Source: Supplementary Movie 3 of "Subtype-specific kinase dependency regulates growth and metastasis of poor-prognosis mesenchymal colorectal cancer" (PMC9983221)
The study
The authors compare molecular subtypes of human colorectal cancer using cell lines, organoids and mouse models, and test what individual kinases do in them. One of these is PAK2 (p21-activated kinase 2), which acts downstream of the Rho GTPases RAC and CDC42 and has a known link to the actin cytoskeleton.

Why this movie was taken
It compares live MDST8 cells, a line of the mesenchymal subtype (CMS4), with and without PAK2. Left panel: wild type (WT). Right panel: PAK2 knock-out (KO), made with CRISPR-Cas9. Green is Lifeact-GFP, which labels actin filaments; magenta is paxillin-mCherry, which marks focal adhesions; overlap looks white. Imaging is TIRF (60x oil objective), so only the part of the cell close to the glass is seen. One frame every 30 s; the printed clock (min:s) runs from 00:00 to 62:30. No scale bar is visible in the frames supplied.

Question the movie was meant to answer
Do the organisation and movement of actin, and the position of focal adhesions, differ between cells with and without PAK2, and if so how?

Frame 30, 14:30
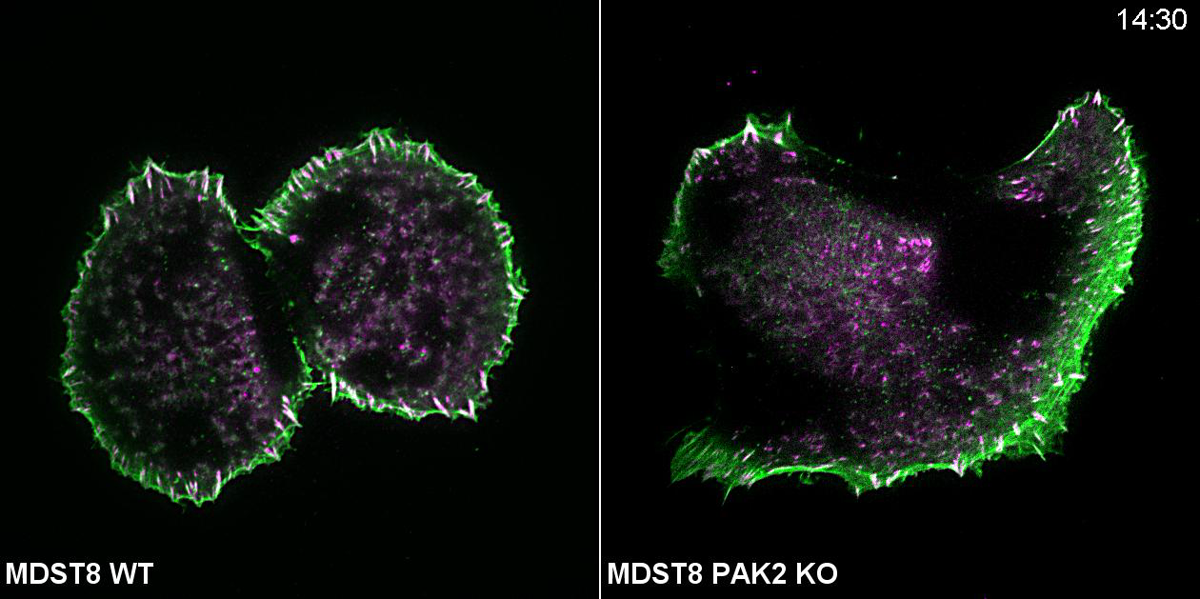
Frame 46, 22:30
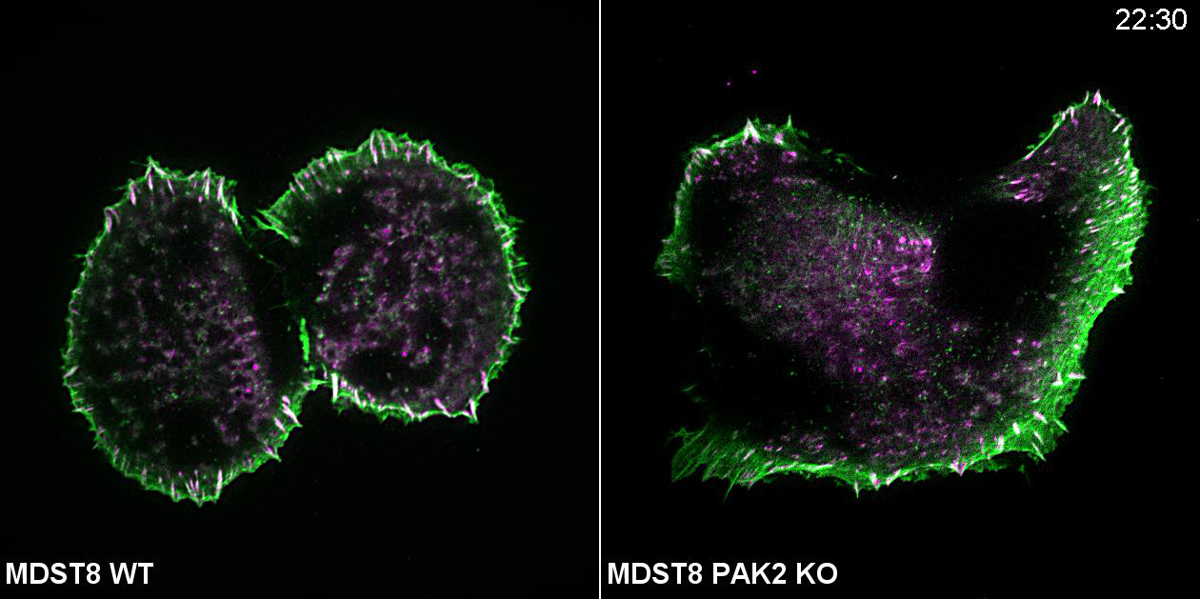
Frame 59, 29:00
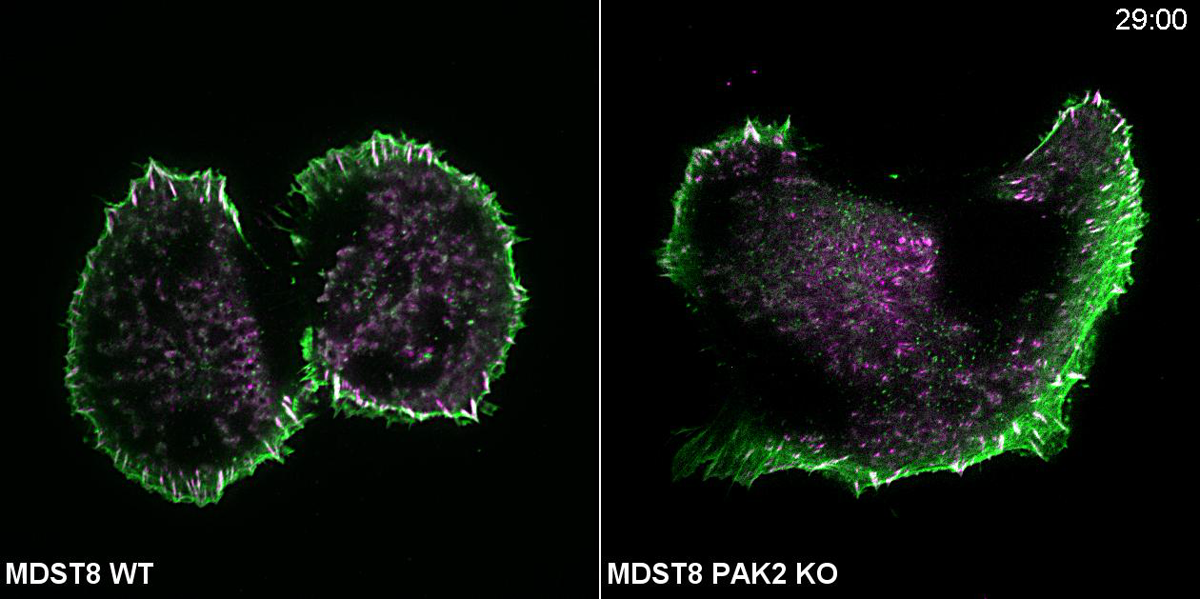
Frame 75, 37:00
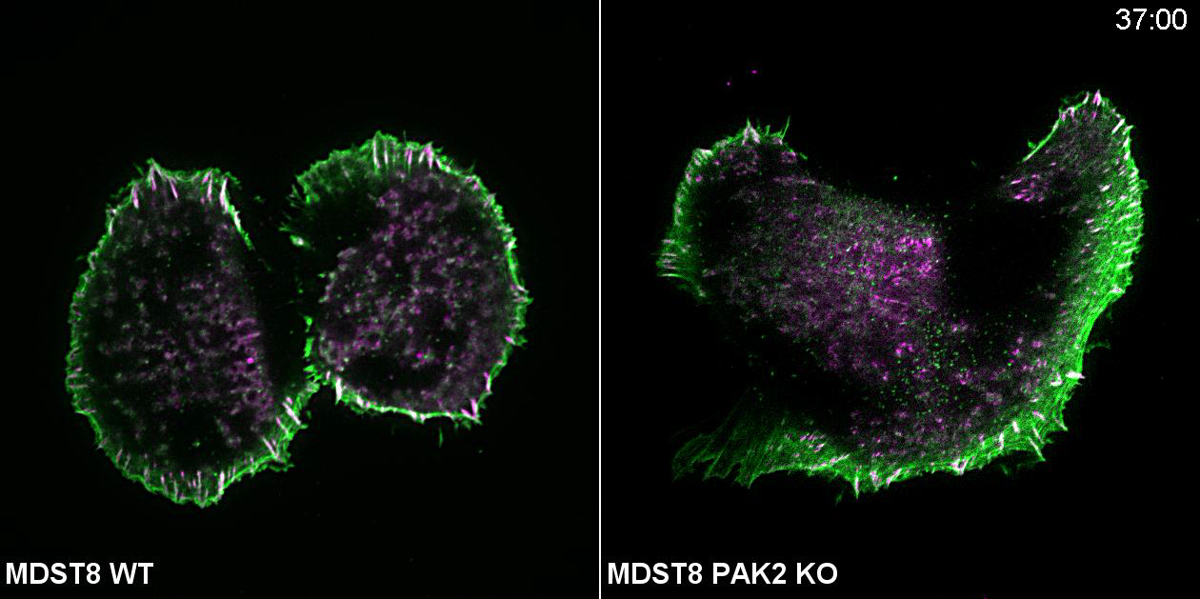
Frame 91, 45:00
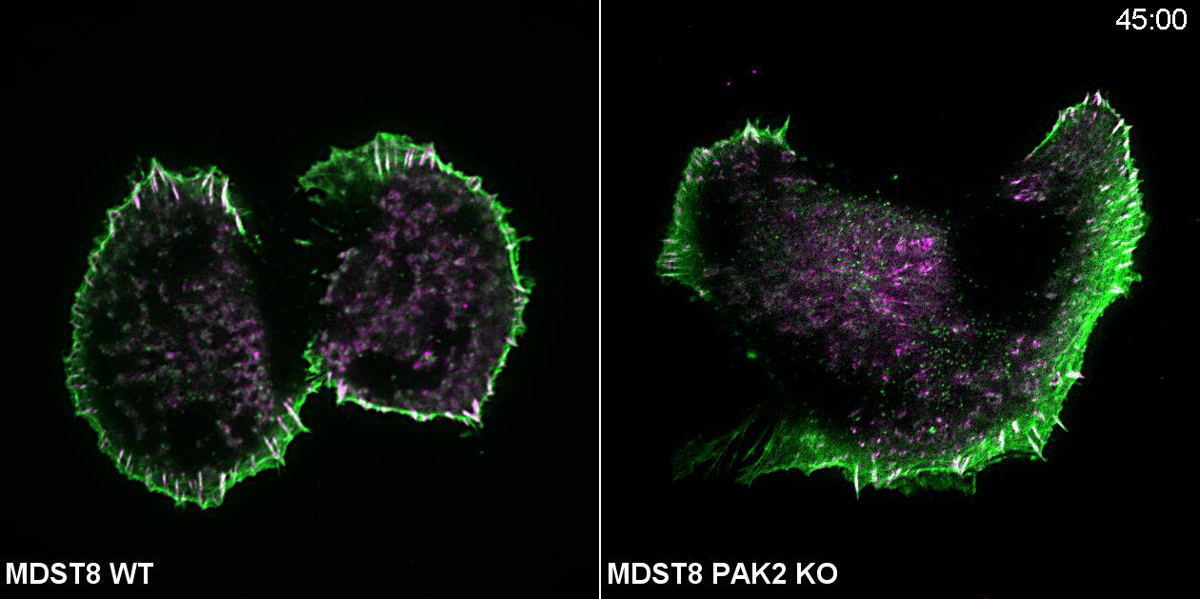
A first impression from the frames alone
Actin puncta without paxillin accumulate in a restricted zone of the knock-out underside. Seen: discrete Lifeact puncta, mostly without paxillin, are sparse in this zone at the start, clearly more numerous by about 30:00-37:00 and still abundant to the end. From about 25:00 others line the upper border of the central patch. They are not equally dense beneath the rest of the body, and no matching field is obvious in the wild-type cells. Established: small ventral actin puncta can be endocytic actin, podosome or invadopodium cores, or actin nodes. Inference: loss of PAK2, or a local fall in tension, may favour branched-actin puncta away from adhesions. The slow local build-up is not explained by the background.

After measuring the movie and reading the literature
Short-lived actin dots gather in one region
In the only filmed MDST8 cell lacking the kinase PAK2, short-lived actin dots carrying little adhesion protein became roughly twice as dense under one part of the cell; one cell cannot tie this to loss of PAK2, and such dots are a known kind of structure.

What cannot be tested comes first: there is one MDST8 knock-out cell, no membrane marker, no identity marker and no rescue, and the one independent pair, HuTu-80, does not repeat the finding. So neither PAK2 nor any mechanism can be credited.

What is seen is narrower than the first reader wrote. Under the knock-out cell, between its central paxillin patch and the lower-right actin band, small Lifeact spots are present from the first frames and become denser. Outside paxillin clusters the count goes from 14 to 28 per 10,000 pixels by frames 71-80, and from 17 to 41 in the upper part, then partly falls. With the same settings the patch core and left body of that cell fall, as do both wild-type cells. In the authors' split-channel version, bright Lifeact spots double, mostly in the first 15 minutes. Spots outside paxillin clusters carry very little paxillin.

Several results go against a stronger claim. Most Lifeact spots in the zone do overlap paxillin. Cruder detectors show a weak rise or none. Without the paxillin mask, bright tracks are born as often in the right-hand wild-type cell as in the zone. The upper border has only a short burst, and the right border gains dots because the patch spreads there, with both backgrounds rising.

The dots last mostly one to three minutes, twice as long as chance linking gives, and drift about half a micrometre. That fits transient ventral actin, endocytic or the Arp2/3-dependent nodes of normal NRK cells, better than mature podosomes or invadopodia. This identity is inferred.

Membrane height is the serious rival. Local background rose in the first 15 frames, and slightly again near frames 46-61 as dots rose. Yet by frame 76 bleach-corrected paxillin background was back to its earlier level while dots were at their peak. Height is therefore unlikely to be the whole story, but is not excluded. Retraction of the lower-left corner follows a different time course.

The paper pictures part of the zone in Fig. 4D and Supp Fig. 3C,E; the text I read discusses edges and adhesions only. The nearest known result is ventral podosome-like puncta in MEFs given PAK inhibitors, but combined PAK1/PAK2 knockdown alone did not cause them, so it does not support a simple knock-out effect. What is left is one instance of a known kind of structure, changing locally over an hour, cause open.

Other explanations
1. Membrane height or focus: explains the right border and probably part of the first 15 frames; as main cause of the zone's rise 0.25. Needs a membrane marker; not available.
2. mCherry bleaching making mixed dots look green: panel paxillin falls about 25-30% and inflates the visual impression and the paxillin-free fraction, but Lifeact-only bright counts also double. Sole cause <0.05.
3. Noise or compression: shuffled-frame tracks are half as long and the split export shows the dots. Sole cause <0.03.
4. PAK2 loss as the cause: masked density exceeds both WT cells. Against: 1 KO cell of different size and shape; no repeat in 1 of 1 HuTu-80 KO cell; unmasked track births in WT right cell not lower; PAK1+PAK2 knockdown alone did not induce rings in MEFs. 0.1.
5. Podosomes/invadopodia: only 4-7% of tracks last >=6 min, no paxillin ring in the mean patch, KO cells lost Matrigel invasion. 0.1; needs TKS5 or a degradation assay.
6. Tension fall from the retracting lower-left corner: it dims steadily from about 18 min to the end (19 -> 3) while dots peak and fall; no clear match. 0.05.
(Identity and cause are separate questions, so these do not sum to one.)

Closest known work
Nearest, PMC12273633 (opened): class I PAK kinase inhibitors or kinase-dead/truncated PAK1/2 in MEFs give broad lamellipodia and ventral rings of podosome-like actin/cortactin puncta. Same: impaired group I PAK, ventral puncta. Differs: rings and waves, vinculin nearby, requires recruited kinase-dead PAK; PAK1+2 knockdown alone had no effect, so it does not predict puncta in a knock-out.
PMC5708734 (opened): Arp2/3-dependent, mobile cortical actin nodes by Lifeact TIRF in NRK cells, not colocalised with paxillin. Differs: no build-up over time, no PAK.
PMC5388532 (opened): PAK1 silencing or PAK1-3 inhibitors increase invadopodia in MEFs. Differs: PAK1, matrix degradation.
Not opened, search openings only: PMC9217951 (actin at some stalled clathrin sites), PMC3206032 (adhesive ventral actin waves).
Left as new: only the local, hour-scale rise of such dots in one PAK2-KO MDST8 cell.

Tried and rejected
Three first detectors were affected by shot noise, paxillin-associated actin and probably colour-resolution loss; they showed weak rises (green-minus-paxillin spots 9 -> 13) or none once negative peaks are subtracted. I then counted Lifeact spots outside long-lived paxillin clusters, checked by overlay and in the split export. Boxes and detector were chosen after seeing the movie, and no blind whole-cell tiling test was run, so the fold change is approximate and no p-value is offered. Contrast-normalised HuTu-80 counts were rejected as evidence because haze and focus changed.

